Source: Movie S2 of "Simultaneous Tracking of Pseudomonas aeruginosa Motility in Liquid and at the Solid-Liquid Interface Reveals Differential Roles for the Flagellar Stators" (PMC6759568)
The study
The authors built a label-free microscope that follows single bacteria in the bulk liquid and at the solid-liquid interface, and used it to compare wild-type P. aeruginosa PAO1 with mutants lacking flagellar stators (the parts of the motor that generate torque).

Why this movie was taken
It shows two imaging modes of the same field, captured alternately about 20 ms apart. Left, total internal reflectance microscopy (TIRM, 488 nm laser): signal comes only from objects within about 200 nm of the glass. Right, digital holographic microscopy (DHM, 685 nm laser): cells appear as diffraction patterns, from which x, y and z positions can be computed. Cells are unlabelled, from log phase, in LB at 37°C in a glass chamber about 100 µm deep. The caption does not name the strain; it is probably wild type. The printed clock runs from 0.00 to 1.56 s, about 40 ms per frame. Scale bar 5 µm.

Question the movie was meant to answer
How does a cell moving near the glass travel, and which part of its body, if any, is close to the surface?

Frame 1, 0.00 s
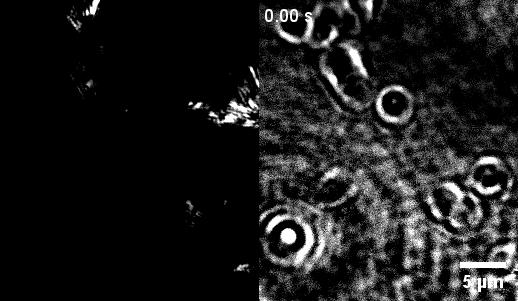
Each *P. aeruginosa* cell is a rod a few micrometres long. From other work, it swims with a single polar flagellum, whose rotor is turned by two stator sets, MotAB and MotCD, powered by proton flow. Reversing the motor switches the cell between pushing and pulling itself. Near glass, drag and hydrodynamic attraction can curve its path and hold it close without adhesion, while the flagellum and the type IV pili, also polar, can make first contact. Closeness and attachment are therefore different states, and the paired views test how they relate to travel: holography locates the body, and TIRM reports whether any part of it lies within about 200 nm of the glass.

At 0.00 s the population is mixed. Several bodies share this small field, one clearly elongated and probably lying roughly along the glass. The cell with a bright centre and multiple rings, and the faint one beside it, have no TIRM counterpart, so both probably sit beyond the evanescent field. The elongated cell and the close pair have only weak, patchy signal near them, consistent with partial proximity. The strongest TIRM patch has no obvious holographic partner, so I leave it unassigned. A single frame cannot show who is swimming, tethered or drifting.

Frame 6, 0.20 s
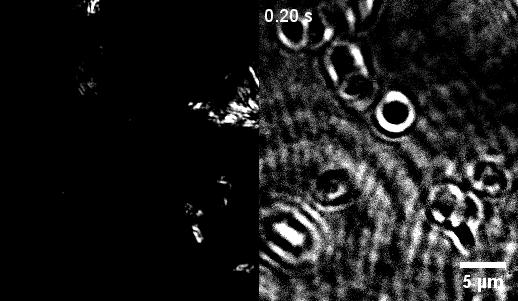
A motile cell has entered the field and is swimming toward the close pair, a larger body and a rounder one, while hugging the glass. It appears at the field edge by about 0.08 s and covers roughly 4 µm from 0.12 to 0.20 s, about 50 µm/s. That is too fast and directed for Brownian drift, so the flagellar motor is probably driving it. TIRM signal travels with the holographic body, so at least part of the body lies within about 200 nm of the glass during fast travel. Proximity has not meant adhesion here.

The rounder member of the pair has gained TIRM signal since about 0.12 s without travelling, so some of its body has probably dipped toward the glass.

The bright-centred cell changes from a round to a bar-shaped pattern whose axis then swings, yet it stays in place and dark in TIRM. It has probably tipped from near end-on and is pivoting; a flagellar tether could do this, but its anchor is not visible.

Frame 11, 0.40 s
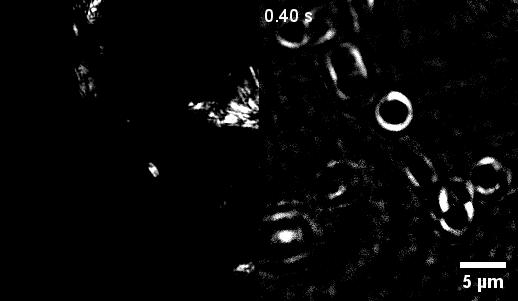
The swimmer runs past the larger member of the close pair, near enough for their TIRM patches to merge at 0.24 s, and keeps going, so this near-surface encounter does not trap it. It covers about 8 µm in 0.20 s on a nearly straight path, roughly 40 µm/s, slightly below my first estimate, with no visible stop or reversal. Its compact TIRM signal accompanies the holographic body throughout, so part of the body stays within about 200 nm of the glass. Steady flagellar thrust, with hydrodynamic attraction limiting escape, probably explains this; the offset between views cannot identify the nearer pole, because the cell moves almost 1 µm in the 20 ms between exposures.

The larger pair member loses its TIRM signal abruptly, between 0.28 and 0.32 s, just as the swimmer clears it. That timing suggests the swimmer's flow or touch lifted it, though chance wobble is not excluded. The rounder member's brief gain had mostly gone by 0.24 s.

The bright-centred cell's axis keeps turning in one sense, by about 130°, without travel or TIRM signal. That favours motor-driven rotation over random tipping, perhaps on a tether, though its anchor remains unseen.

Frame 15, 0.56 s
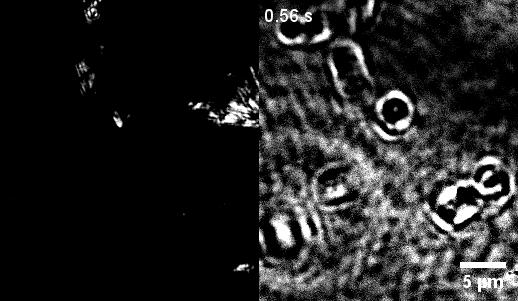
The swimmer reaches the flank of the stationary round-patterned cell without having slowed. It covers about 6.5 µm in 0.16 s, again roughly 40 µm/s, while its TIRM signal remains, narrow and elongated along the path. Its body therefore probably points along travel, with part of it still within about 200 nm of the glass. Sustained flagellar thrust is probably still driving it up to this point.

The round-patterned cell stays put as the holograms merge. A tiny fixed TIRM speck at its place before and during the encounter suggests an upright body with one pole near the glass, though attachment is unproven.

The bright-centred cell turns about a further 100°, still without TIRM signal, but in the opposite sense to its turning before 0.40 s. A motor switching its rotation sense on an unseen tether would do this; tethered *P. aeruginosa* do switch between senses (PMC4817248). A cell that is tilting freely could also appear to turn back, so the tether stays a hypothesis. The larger member of the close pair also reorients, by about 45°, in the opposite sense to the bright-centred cell. Only faint, fleeting TIRM specks appear near it, so it could be pivoting on a small contact or simply wobbling.

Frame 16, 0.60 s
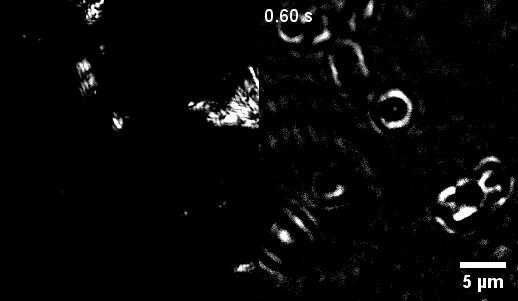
The swimmer's run now breaks off beside the round-patterned cell. At 40 µm/s it should have moved about 1.6 µm in this interval, yet its TIRM patch shifts by only about 0.1 µm. Two bodies are still distinguishable there: a fringe of the swimmer's hologram lies against the ring's flank, and the resident's tiny TIRM speck persists beside the larger patch. So the swimmer itself has probably halted while still within about 200 nm of the glass. It may have stalled by collision, been caught by a pilus or the flagellum, or paused its motor; free-swimming *P. aeruginosa* also pause briefly without any obstacle (PMC4817248). TIRM patches brighten across the field together, so this is not evidence of closer contact.

The bright-centred cell turns on by roughly 10-25°, equivalent to 1-2 turns per second if sustained, a pace plausible for a tethered flagellar motor. The faint cell beside it barely changes its axis, which argues against shared flow driving the turn.

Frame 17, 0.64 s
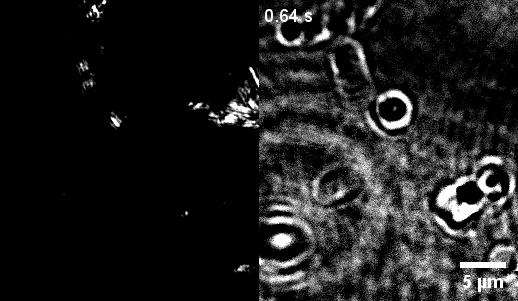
The swimmer remains halted: about 80 ms after it reached the round-patterned cell, no body has emerged beyond it, and the extra fringe still lies along the ring's flank. At its former 40 µm/s, the swimmer should have moved another 1.6 µm, but its TIRM patch shifts only about 0.3 µm, so part of the body stays near the glass. A collision stall, a pilus or flagellar catch, or a motor pause all remain possible. The weaker TIRM is not evidence of lift-off, because patches dim across the field together.

The bright-centred cell keeps its place while its pattern's long axis swings roughly 45°, or about 3 turns per second if sustained, in the same sense as since 0.40 s. Its rounder pattern may mean the body is tilting more upright, though raised hologram contrast exaggerates its rings. Its faint neighbour holds its axis, again favouring motor-driven turning over shared flow, but any anchor remains unseen.

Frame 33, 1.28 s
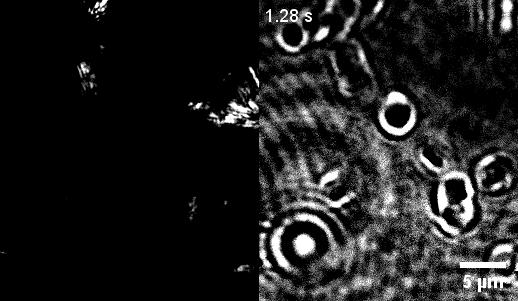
The swimmer breaks free, runs on, reverses and comes back. It starts creeping past the round-patterned cell by 0.68 s and is at about 40 µm/s again by 0.72 s, so the halt lasted only about 0.1 s. It then runs roughly 7 µm farther, past the end of the elongated cell and beyond its side. At about 0.88-0.92 s it stops within one or two frames and returns at about 45 µm/s, at first within 0.3 µm of its outgoing track. Both views show the turn. Such a sharp about-face without a loop is what a single polar flagellum would give by reversing its motor, so that the cell changes between being pushed and pulled.

TIRM signal stays with the body through the halt, the run and the reversal, so none of these required leaving the glass. On the way back the swimmer passes the round-patterned cell without stopping. Just beyond it, between 1.12 and 1.16 s, its TIRM signal drops about tenfold to a thin trace, and by 1.28 s it is gone, while its hologram continues toward the close pair. The body is therefore lifting out of the 200 nm layer as it swims.

The resident loses its TIRM speck and its ring becomes lopsided after the swimmer leaves at about 0.72-0.80 s, so it was probably jostled. The larger pair member reorients and gains an elongated TIRM patch, so more of its length probably lies near the glass.

The bright-centred cell moves steadily by about 2.5-3 µm from 0.68 to 1.24 s, about 5 µm/s, still dark in TIRM. This weakens a fixed tether; slow swimming or free tumbling fits better.

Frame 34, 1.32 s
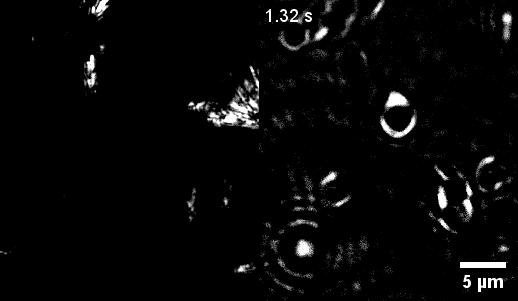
The returning swimmer keeps running, now clear of the near-glass layer. Its hologram advances about 2 µm toward the close pair and begins to merge with the larger member's pattern, roughly 45-50 µm/s and in line with its return track, so the flagellar motor is still driving it. This is the cell that reversed, because its body can be followed without a break from the turning point to here.

It has no TIRM signal even though the fixed patches brighten together, so it probably travels above the 200 nm layer. Its speed hardly changes on leaving that layer, so in this cell being near the glass cost little speed. The pair's TIRM gain shares that general brightening and shows no new contact.

The bright-centred cell stays nearly end-on and dark in TIRM, with too little movement to settle tether versus tumbling.

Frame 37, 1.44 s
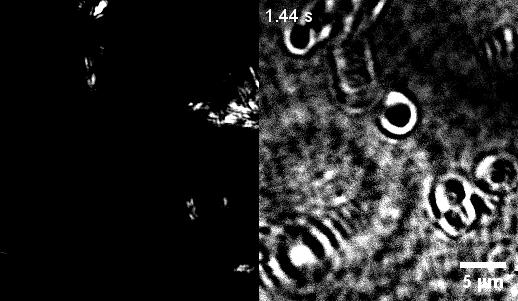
The returning swimmer is probably crossing the close pair and coming out on its far side. It overlaps the larger member's hologram at 1.36 s. Slanted bars then appear between the two members at 1.40-1.44 s, where a cell holding about 45 µm/s on the same line should be. The overlap of three patterns keeps this a probable reading. A faint TIRM trace between the members, in the 1.40 s frame only, may be the swimmer dipping briefly toward the glass. Otherwise it stays dark in TIRM, so the pair again does not stop it. The pair's own TIRM patches dim with the fixed patches, so they show no new contact or clear release.

The bright-centred cell tips from nearly end-on to tilted. Its fringes swing roughly 50-60° in the first 80 ms, about 2 turns per second, then hold or slip back slightly, while its centre shifts under 1 µm. A motor could turn and pause this way, but free tumbling remains possible; without TIRM signal, any anchor is unseen. Its faint neighbour keeps its axis, again arguing against shared flow.

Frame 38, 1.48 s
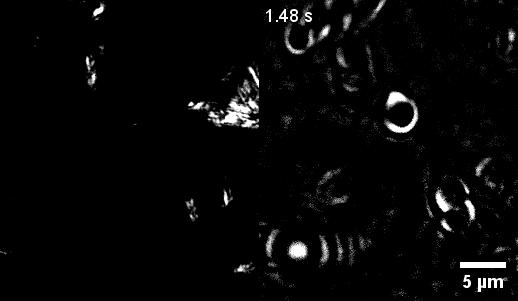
The rounder member of the pair comes nearer the glass. Its TIRM patch lengthens and grows about 2.5-fold over its level at 1.40 s, when the overall TIRM brightness was at least as high, so the gain is real and not the field-wide flicker. It keeps its place, so more of a tethered or settling body has probably dipped into the 200 nm layer. The passing swimmer may have nudged it, but only the timing suggests that. The swimmer itself cannot be made out in this weak hologram.

The faint cell beside the bright-centred one changes its pattern from two bars to an open loop without travelling. It has sat there since the start, so it is probably changing tilt or depth, not arriving.

The bright-centred cell resumes turning after its hold: its fringes swing about 40° in 40 ms, roughly 3 turns per second if sustained, while its centre shifts only about 0.6 µm. Intermittent motor torque fits, but one step cannot exclude wobble, and it remains dark in TIRM.

A tiny TIRM speck reappears beside the stationary round-patterned cell, consistent with one pole near the glass, though fixed patches also brighten.

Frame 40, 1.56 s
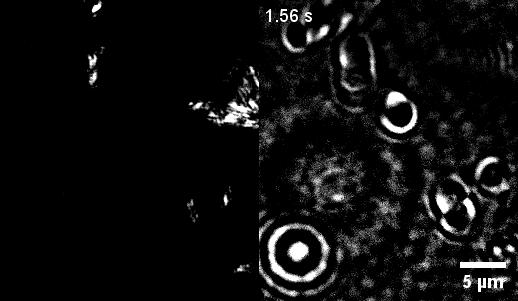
The swimmer is probably leaving the field on its return line. At 1.52 s extra loops appear beyond the pair near the field edge, where a cell swimming at about 45 µm/s since 1.44 s should be, and by 1.56 s they have reached the edge. They carry no TIRM signal, so it exits above the 200 nm layer. Overlap with other fringes leaves a second fast cell possible.

The bright-centred cell stops showing a turning axis and tips nearly end-on. Its side fringes give way to concentric rings by 1.52-1.56 s, while its centre hardly moves. Hologram contrast has risen across the field since 1.48 s, exaggerating the rings, but the loss of the side fringes is probably real tilting. The roughly 3 turns per second is therefore not sustained; tethered turning and free tumbling both remain possible, as it is still dark in TIRM. Its faint neighbour stays within about 1 µm as its loop closes and fades, so it is probably changing tilt or depth.

The rounder pair member's TIRM patch remains stronger than before 1.48 s, so part of it stays near the glass. The speck at the round-patterned cell vanishes, which in so faint a signal does not establish release.

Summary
*P. aeruginosa* swims with one polar flagellum, powered from other work by the proton-driven MotAB and MotCD stators (PMC13584743). Near glass, hydrodynamic attraction can hold a cell close without adhesion. TIRM reports which bodies come within about 200 nm, and holography locates them.

One swimmer runs, pauses, runs on, reverses and goes back. It entered by 0.08 s and covered about 19 µm from 0.12 to 0.56 s at roughly 40 µm/s, passing the close pair. It halted for about 0.1 s beside the round-patterned cell, then ran another 7 µm. At 0.88-0.92 s it turned straight back and retraced its track at about 45 µm/s. TIRM signal stayed with it through the halt and the turn, fell about tenfold at 1.16 s and was gone by 1.28 s. It then probably crossed the pair and left the field above the near-glass layer.

Other cells mostly stayed near one place. The bright-centred cell turned at up to 2-3 turns per second, changed its sense of turning near 0.40 s, and later moved 2.5-3 µm, always dark in TIRM. The elongated cell and both pair members changed orientation or proximity.

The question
Largely, for one cell. It travels fast and nearly straight with part of its body within about 200 nm of the glass, pauses, and reverses sharply along its own track, as expected if the polar motor switches between pushing and pulling. Closeness therefore means neither arrest nor adhesion, and the cell can leave the surface without slowing.

While close, its TIRM signal is narrow and elongated along the path, so the body probably points along travel. The thin trace at 1.16-1.24 s suggests that less of it is close as it lifts. Which pole is nearer remains unresolved: the cell moves almost 1 µm between exposures, and neither flagellum nor poles are visible. With one clear swimmer of unnamed strain, the movie cannot show how typical this is.

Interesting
1. *Reversal, then departure (0.88-1.28 s).* The swimmer lifts off about 0.25 s after reversing. Pushing and pulling may hold a cell at glass differently, or passing over the resident on the way back may have tilted it up. Confident of the order, unsure of the cause. Flagellar labelling with many tracked reversals on bare glass would separate these.

2. *Pause beside another cell (0.56-0.68 s).* Collision, a pilus or flagellar catch, or a spontaneous motor pause all fit; free swimmers also pause and keep their direction (PMC4817248). It passed the same resident on its return without stopping, so the resident is not an obligatory trap. Comparing pauses at residents and on bare glass, in wild type and *pilA*, would test this.

3. *Turning without visible contact (0.08-1.56 s).* The bright-centred cell's change of turning sense fits a motor switching on a tether, but its drift at about 5 µm/s fits free movement better. Sure it reorients; unsure why. Flagellar labelling and double stator mutants would help.

4. *Two near-glass patches on the elongated cell.* Its TIRM signal grows from faint at 0.00 s to two patches about 2 µm apart by about 0.44 s. It may be settling lengthwise, or be dividing; interference could also split one contact.

